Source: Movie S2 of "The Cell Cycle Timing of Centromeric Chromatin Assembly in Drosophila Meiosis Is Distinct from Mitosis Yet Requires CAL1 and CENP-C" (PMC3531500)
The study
The authors ask when in the cell cycle the centromeric histone CID (the fly CENP-A) is added to centromeres in Drosophila melanogaster tissues. They use fixed and live imaging of larval brains, testes and ovaries.

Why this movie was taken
It follows one dividing neuroblast, a large stem cell in a morphologically distinct circular niche of the larval brain. It divides asymmetrically into a self-renewing mother stem cell and a daughter that later differentiates. Transgenic larvae, no other treatment stated. GFP-CID (green) marks centromeres; H2Av-RFP (red) marks chromatin. Single panel with other nuclei around the neuroblast. Widefield DeltaVision imaging, 20-30 z sections 0.2 µm apart per time point, constant exposure, deconvolved. One frame every 3 min, 11 frames; no clock printed. Scale bar 15 µm. In the related still figure the daughter is the upper cell and the mother the lower; the same orientation here is likely but not stated.

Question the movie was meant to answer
Does the GFP-CID signal at centromeres change as a neuroblast divides, and if so when, and how do the two resulting cells compare?

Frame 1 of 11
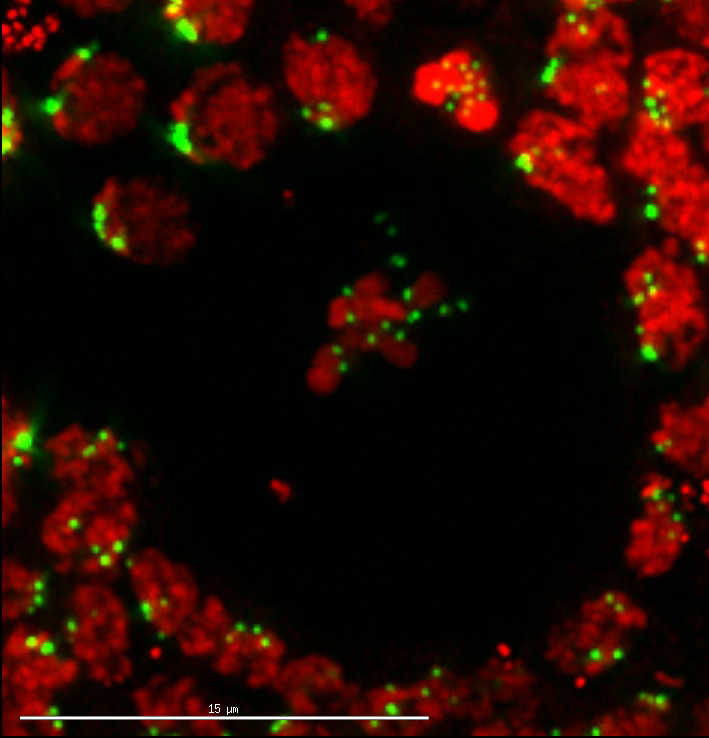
The large dark space is a single neuroblast, a stem cell ringed by the nuclei of smaller neighbours. It normally divides unequally, renewing itself and budding off a small daughter that later differentiates. Each of its centromeres is specified by nucleosomes containing CID. From other work, existing CID is shared between sister DNAs at replication, so each cell cycle must add new CID to keep centromere identity. The timing differs between systems: late mitosis in fly embryos, for example, and G1 in human cells. Following GFP-CID through this division will test when the signal changes and whether mother and daughter match.

The neuroblast is now in mitosis before anaphase, probably prometaphase. H2Av-RFP shows condensed chromosome arms in one irregular group near the middle of the cell, not yet a tight plate or two separating sets. Several GFP-CID spots lie in close pairs, as expected for sister centromeres still held together. A few pairs sit outside the main mass with little visible chromatin; these may be the tiny fourth chromosomes or chromosomes still congressing. The centromere spots are small and modest, giving the baseline. Most neighbours look interphase, with granular chromatin and often brighter, clustered centromeres, so clustering alone could raise their apparent signal. One compact, H2Av-bright nucleus bordering the neuroblast may be mitotic or dying.

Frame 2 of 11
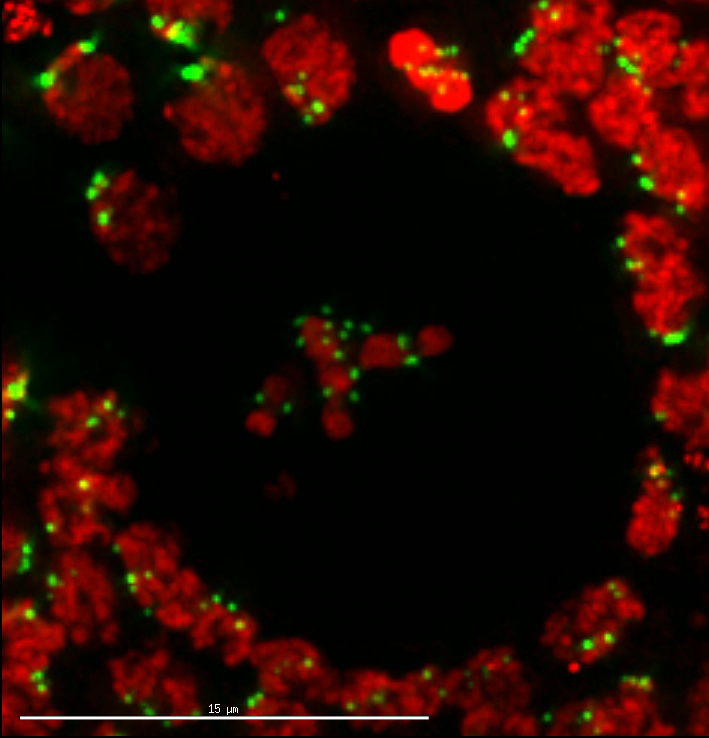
The neuroblast is still in mitosis before anaphase, and its sister centromeres have not parted into two sets. The condensed chromosomes are spread enough to show their architecture: at the outlying chromosomes, H2Av-RFP-labelled arms lie on either side of a pair of GFP-CID spots. That fits metacentric chromosomes whose sister centromeres face opposite ways, probably pulled by microtubules from opposite poles while cohesin still joins them. The pairs do not share one clear axis and there is no tight plate, so late prometaphase is likely, though the spindle is unlabelled.

The chromatin-poor pairs that lay apart in the previous frame are no longer isolated, and several spots now gather at the edge of the main group. This is compatible with congression, but I cannot match individual chromosomes across three minutes.

GFP-CID spots remain small and show no clear gain, so there is no visible sign of net CID loading yet. The bright compact neighbour stays condensed with discrete centromeres, slightly favouring mitosis over death.

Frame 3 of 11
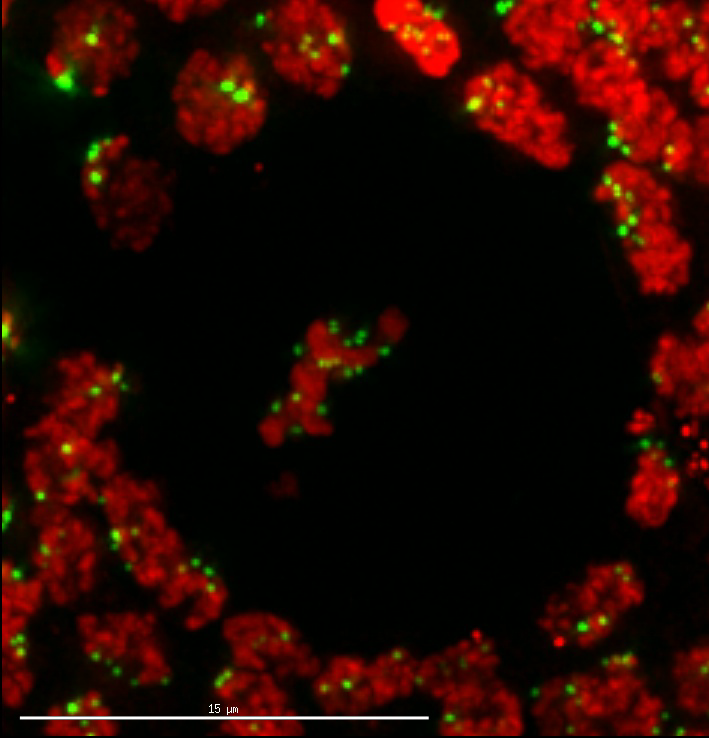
The neuroblast is aligning its chromosomes toward a metaphase plate. The previously separate chromosome, with its centromere pair, now lies with the others, and the H2Av-labelled arms form one more continuous, oblique band. This probably reflects microtubules and motors balancing forces on sister kinetochores while cohesin holds the sisters together. Several GFP-CID spots lie along both flanks of the band, as expected if sisters increasingly face opposite poles. Others are still scattered within it and an arm protrudes at one end, so this is late prometaphase or early metaphase. There is no gap through the chromatin, so anaphase has not begun.

GFP-CID spots stay small and about as bright as before, so alignment brings no evident net loading. Neighbouring interphase nuclei show why caution is needed: one bright centromere cluster now appears as several separate spots, probably through a changed focal plane or nuclear rotation rather than CID turnover.

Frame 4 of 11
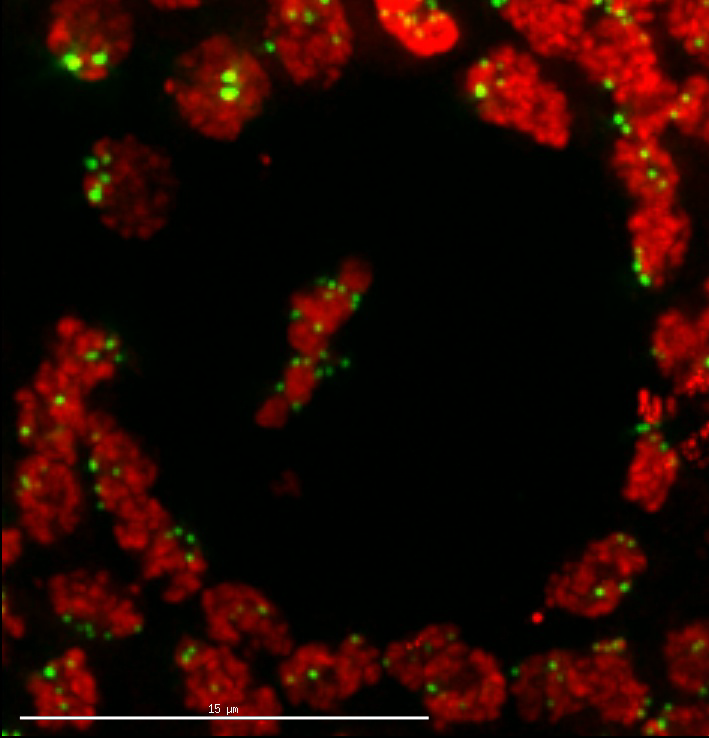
The neuroblast has drawn its chromosomes into a narrower, straighter metaphase-like plate. The H2Av-labelled arms that made the band irregular three minutes ago are now largely in line, with arms still protruding at both ends, probably because long arms trail outside the spindle while kinetochores hold the centromeres near its equator. GFP-CID spots lie along both faces, consistent with sister kinetochores pulled toward opposite poles. No chromatin gap has opened, so cohesin probably still joins most or all sisters.

A few centromere spots sit off one face with little visible chromatin. They could be the tiny fourth chromosomes, which often lie off the plate in fly cells; one small group alone is not evidence of anaphase. A faint H2Av patch farther away has no visible centromere and stays put, so it is not clearly an unaligned chromosome.

The GFP-CID spots remain small and no clearly brighter, so reaching the plate has brought no evident net CID loading.

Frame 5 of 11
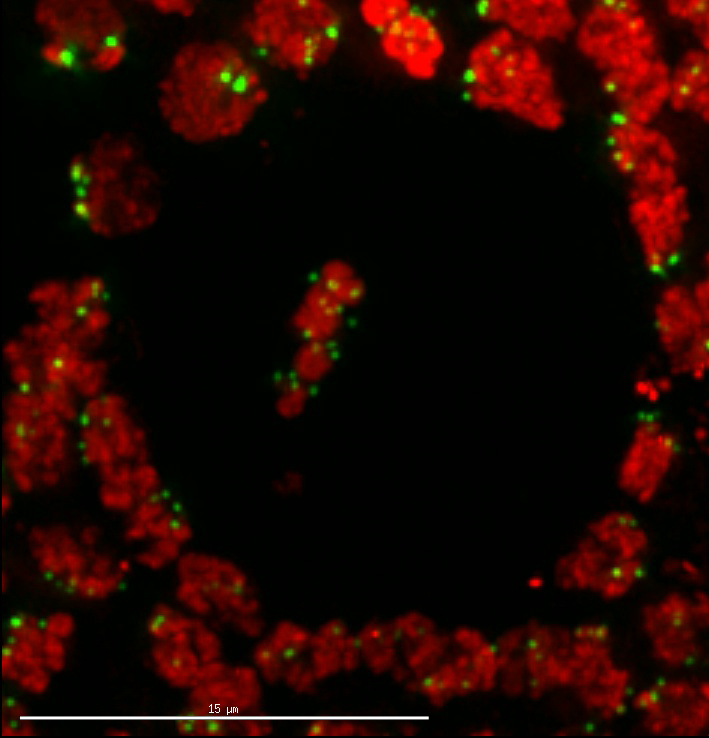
The neuroblast is still in metaphase, holding its aligned chromosomes without separating sisters. The H2Av-labelled plate is slightly shorter and turned a little, with less arm protruding at its ends, which could reflect tighter alignment, spindle rocking or arms moving out of focus. No gap runs along it, so cohesin probably still joins most sisters. The spindle checkpoint may still be restraining anaphase, though neither spindle nor checkpoint is labelled.

GFP-CID spots still flank both faces, as expected for sister kinetochores under opposing pull. A small group now stands off the face opposite the chromatin-poor spots noted before, while other spots remain near the first face. Moving kinetochores, off-plate fourth chromosomes or a changed view could explain this; two whole sets are not parting.

The neuroblast's centromere spots remain small, with no consistent gain. Time spent at metaphase has therefore brought no visible net CID loading, although balanced exchange would go unseen.

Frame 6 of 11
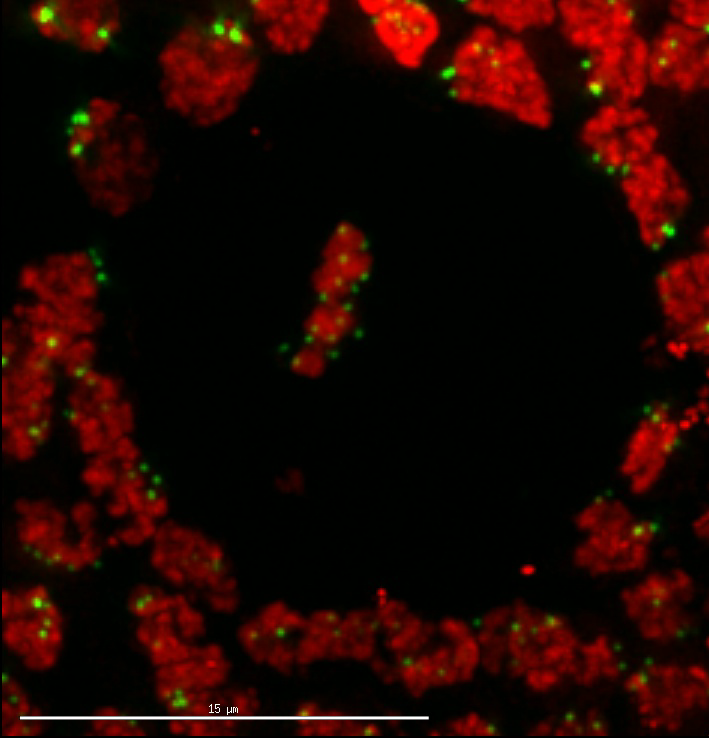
The neuroblast is still holding at metaphase, with no sisters parting into two sets. The H2Av-labelled chromosomes remain one continuous plate, at much the same angle. Its shift within the field is partly shared by the surrounding nuclei, so it need not mean spindle movement. About 16 GFP-CID spots can be resolved, close to the full number expected for the sister centromeres of eight duplicated chromosomes. They form a clear row along one face, with others along the opposite face or over the plate, as expected if sister kinetochores are pulled toward opposite poles. One or two chromatin-poor spots still sit off each face.

The cell has now spent at least 15 minutes before anaphase. Wild-type larval neuroblasts take about 9 minutes from nuclear envelope breakdown to anaphase in another live study (PMC5155540), so the checkpoint may be delaying it, possibly under imaging stress.

Continued metaphase brings no net CID gain. The summed centromere signal has instead slipped by about a third since the first frame, while the plate's H2Av signal is almost unchanged. Neighbouring nuclei show the same fading, so bleaching or drift in depth is likelier than CID loss. The faint H2Av patch did not move with the plate, further weakening the case for an unaligned chromosome.

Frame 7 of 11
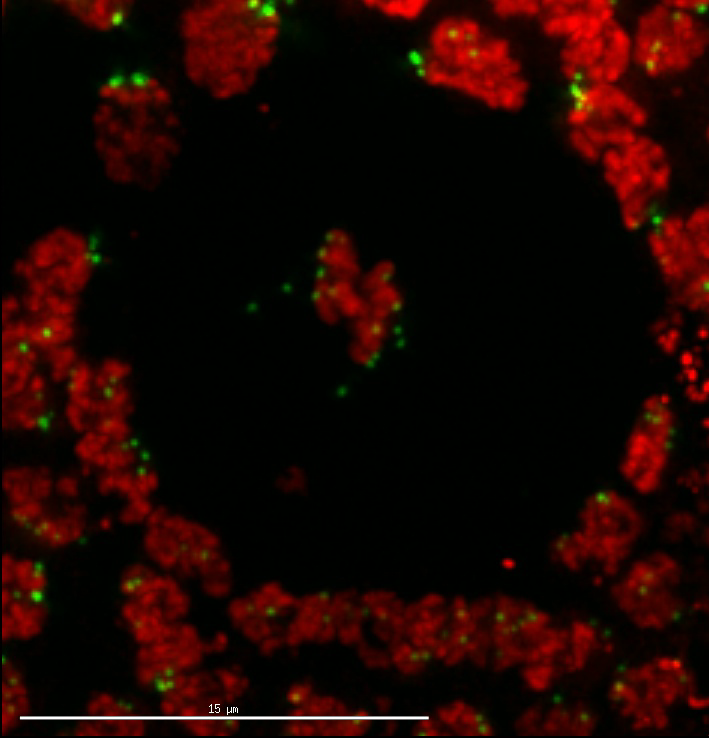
The neuroblast has entered anaphase and is pulling its sister chromatids apart. The single plate of H2Av-labelled chromatin is now two offset lobes, still touching in the middle. The GFP-CID spots have resolved into two groups of eight along the outward, opposite-facing edges, with centres about 3.4 µm apart. Eight per side is what equal segregation of a fly's eight chromosomes requires, and a plate that had merely buckled or rotated would not be expected to give it. Presumably separase has cut cohesin, so kinetochores lead toward opposite poles while the arms still trail between them.

Three chromatin-poor centromere spots lie well clear of the main mass, two beyond one lobe and one past the end of the other. They are probably fourth chromosomes running ahead of the larger ones; two per pole are expected, so a partner of the single one may lie closer to the chromatin.

The neuroblast's GFP-CID spots are still small and no brighter, so no net CID gain accompanies sister separation. Clustered centromeres in neighbours have shifted again as the tissue moved, so their brightness is not informative.

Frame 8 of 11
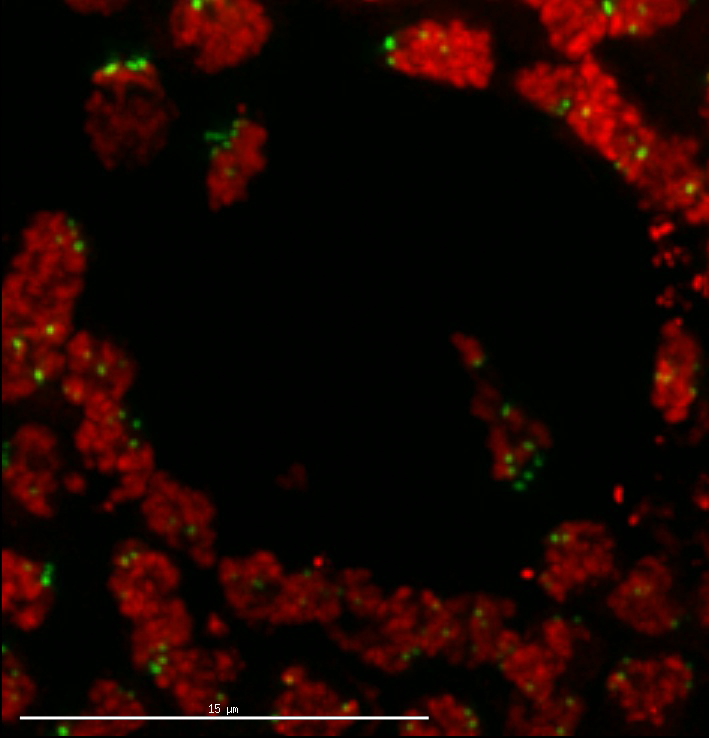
The neuroblast has separated its sister chromatids and is now in late anaphase, which confirms that the two joined lobes three minutes ago were anaphase onset. Two H2Av-labelled sets now lie about 14 µm apart along the axis those lobes had begun to define. GFP-CID spots cluster on the outward side of each set, as expected if kinetochores lead while arms trail. Such a wide split within one interval probably combines chromosome-to-pole movement with spindle elongation.

The upper set is compact and nearer the cell's edge, so it probably belongs to the future daughter. The lower set trails a long tail containing at least two centromere spots, so some chromosomes may be lagging, although uneven focus could exaggerate this. No cleavage furrow can be seen without a membrane marker.

The centromere spots show no convincing gain in either set. Crowding at the leading edges could itself raise apparent brightness, so net CID loading is still not evident.

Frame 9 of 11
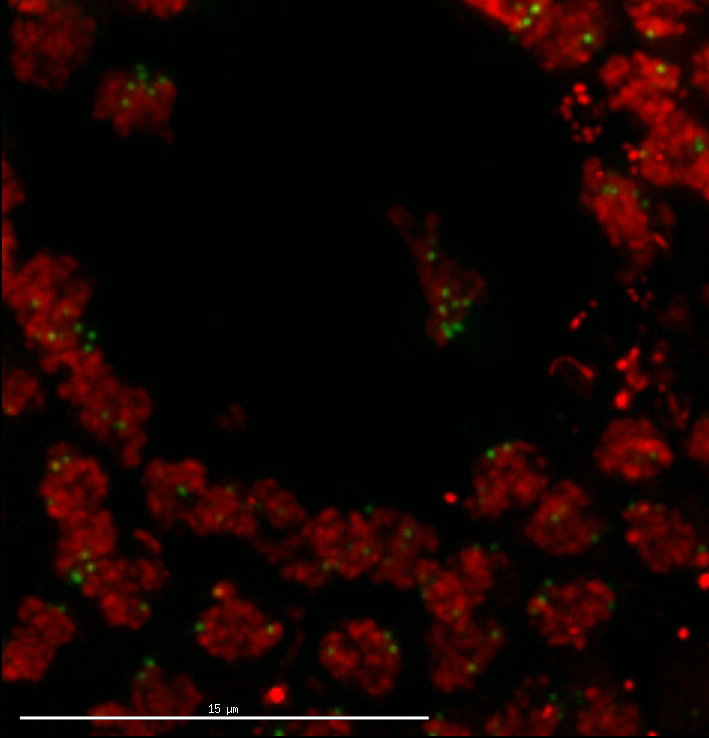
The neuroblast has stopped driving its two chromosome sets apart and is probably moving from late anaphase into telophase. The sets remain about 13-14 µm apart after the large separation of the previous interval, and relative to its neighbours the probable mother's set has moved back toward the cell interior. The probable daughter's set has become broader and rounder, as if its chromosomes were gathering into a nucleus, though rotation could contribute. The mother's set has gathered the nearly detached piece of its tail into one continuous mass, so those chromosomes were trailing rather than lost; two arms still point back toward the midzone.

The mother's centromeres stay mostly on its outward side, keeping the polarity that anaphase imposed. The daughter's cluster has swung onto the flank of its set, probably because the whole set turned once the spindle's pull eased.

Neither set gains GFP-CID signal. The mother's spots stand out more because its H2Av signal is dimmer and several overlap at the tip, but their summed signal has not risen. The daughter's spots are fainter than before and fewer are resolved. The tissue jumped by several micrometres in this interval, so depth could explain that dip, and no reliable mother-daughter difference is evident.

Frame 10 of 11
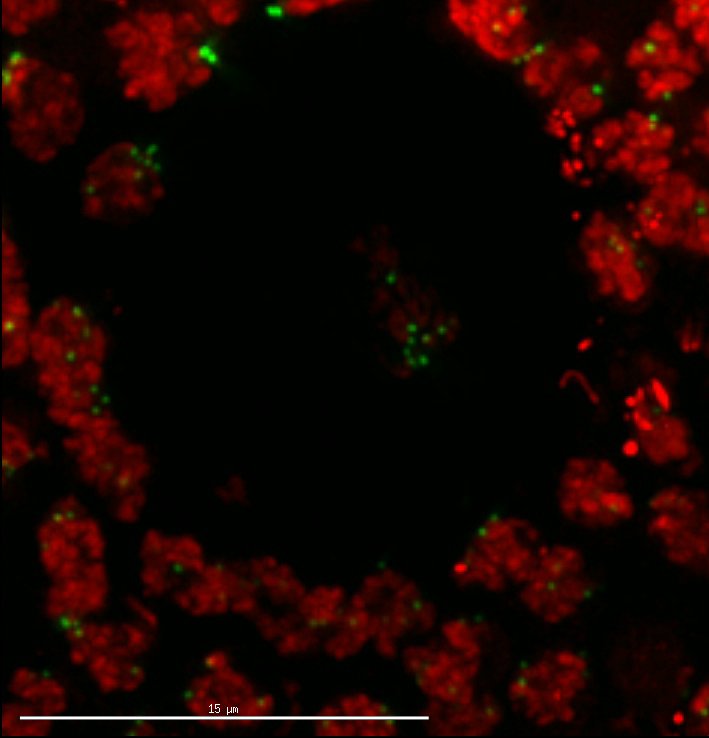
Both products of the neuroblast division are rebuilding interphase-like nuclei, supporting the earlier reading of telophase and suggesting early G1 is near. The probable daughter's set is now a rounded nucleus about 3 µm across with dark gaps in its chromatin. The probable mother's set has lost its solid, tapered outline, and its H2Av signal is fainter and granular, as expected if chromosomes decondense into a larger volume, though focus may add to the dimming. The sets now lie about 12 µm apart, mainly because the mother's has drawn back inward relative to the surrounding tissue, probably as the spindle disassembles.

The mother's centromeres remain mostly toward its outward side, so some anaphase polarity persists. The daughter's stay clustered, but on the flank of the nucleus, so clustering outlasts their orientation toward the pole.

GFP-CID spots look more distinct in both nuclei, but mainly because the chromatin around them has faded and they are less crowded. The mother's summed signal is essentially unchanged, and the daughter's has recovered only part of its recent dip. CID loading may be beginning around mitotic exit, but this interval does not show it clearly, and no reliable mother-daughter difference is evident. The very bright centromeres of nearby nuclei newly came into view as the tissue shifted.

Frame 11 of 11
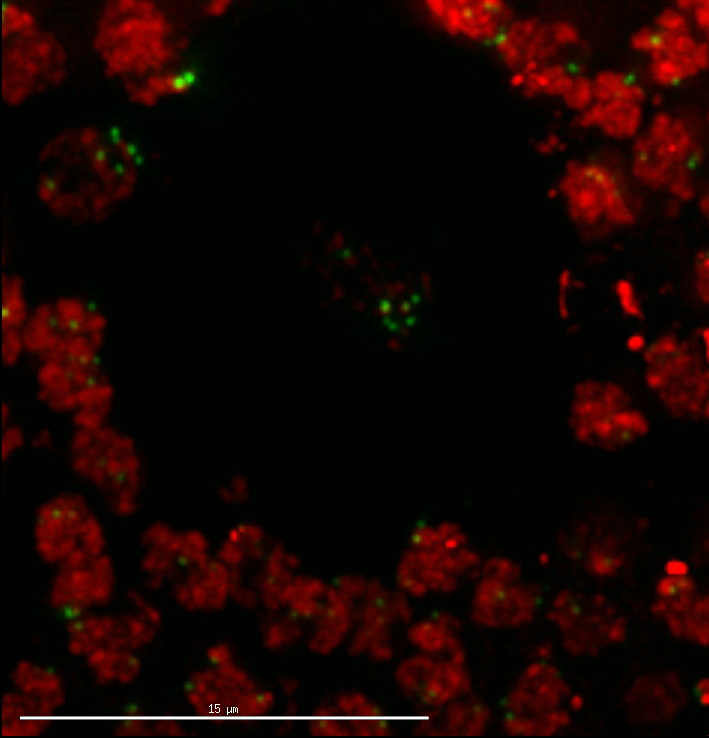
Both products of the neuroblast division appear to be entering early G1. The probable daughter's nucleus has swelled from about 3 to 3.5 µm, its H2Av-labelled chromatin now lying mostly around a hollow interior where a nucleolus may be re-forming. The probable mother's chromatin has thinned to sparse grains. In other live work, H2A signal also weakens in the neuroblast nucleus as its genome spreads through a nucleus that grows far more than its sister's (PMC8491657). The nuclei stay about 12 µm apart, so spindle-driven movement has ended.

GFP-CID spots have brightened in the daughter's nucleus, while the mother's have held steady as its chromatin decondensed. Summed over both products, the signal has risen by about a quarter since 24 min, while neighbouring centromeres did not brighten. The individual spots are now about as bright as late in metaphase, but not brighter than when the plate first formed. A steady fade that has turned into a rise weakly favours net CID loading from telophase into early G1, probably by the chaperone CAL1, known from other fly work. The daughter dipped when the tissue jumped, so part of its gain may be a return to focus. Its spots now match the mother's in brightness.

The mother's centromeres remain mostly toward its outward side, while the daughter's main cluster still lies on its flank.

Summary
Centromeres in this neuroblast carry their identity in CID nucleosomes, which each cell cycle must replenish. From 0 to 6 min, condensed chromosomes with paired GFP-CID spots congressed. A metaphase-like plate formed by 9 min and held to 15 min, with about 16 centromeres along and over it, close to the full sister set. By 18 min anaphase had begun: eight spots lay on each side, in groups about 3.4 µm apart. By 21 min the sets lay about 14 µm apart, centromeres leading and arms trailing. At 24 min separation had stopped and the probable daughter's centromere cluster had swung to its flank. From 27 to 30 min both products rebuilt interphase-like nuclei, suggesting telophase into early G1: the probable daughter stayed compact, reaching about 3.5 µm, while the probable mother's H2Av chromatin became sparse and grainy. The daughter can be followed through the tissue shifts as a small nucleus with a cluster of separate, modest spots, though without a membrane marker its identity is still inferred.

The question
Partly. GFP-CID showed no gain from prometaphase through anaphase. Its summed signal fell by roughly 40% from 0 to 18 min, as neighbouring centromeres also faded, so bleaching or depth drift is likelier than CID loss. After mitosis the fall stopped, and from 24 to 30 min the sum over both products rose about a quarter while neighbours did not brighten. Spots ended about as bright as in late metaphase, not brighter than at plate formation. This weakly favours net CID loading from telophase into early G1. The rise lies mostly in the daughter, which had dipped when the tissue jumped, so focus may contribute; the mother held nearly steady. The mother's spots were somewhat brighter from 21 to 27 min and the two matched at 30 min, so no lasting mother–daughter difference is shown. One cell was followed, the movie ends before any plateau, and balanced exchange or later G1 loading would go undetected.

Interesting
1. The probable mother's chromatin disperses far more than the daughter's by 30 min. In other work, neuroblast nuclei outgrow their sisters by more than 30-fold in volume because resealing and membrane supply are unequal (PMC8491657). Moderately sure the same is happening here, since focus also dims H2Av. An open question is whether nuclear growth alters CID loading. Test: measure GFP-CID per centromere with a lamin reporter, in normal neuroblasts and in ones with two equal nuclei.

2. Anaphase began only after at least 15 min in mitosis, against about 9 min from nuclear envelope breakdown in another live study (PMC5155540), and chromosomes trailed in the mother's set before rejoining it. Segregation still gave eight visible centromeres to each side. Checkpoint delay, imperfect attachment or phototoxicity could explain the slowness. The delay is clear; its cause is a guess. Test: label spindle and Mad2, lower the light dose, and compare checkpoint mutants.

3. The division axis points toward a group of round nuclei with bright, clustered centromeres. These may be earlier daughters budded at the same pole, retaining clustered centromeres and loaded CID. Low to moderate confidence. Test: follow successive divisions with a membrane marker and lineage labels, staining Prospero and Deadpan, and measure summed GFP-CID per nucleus.

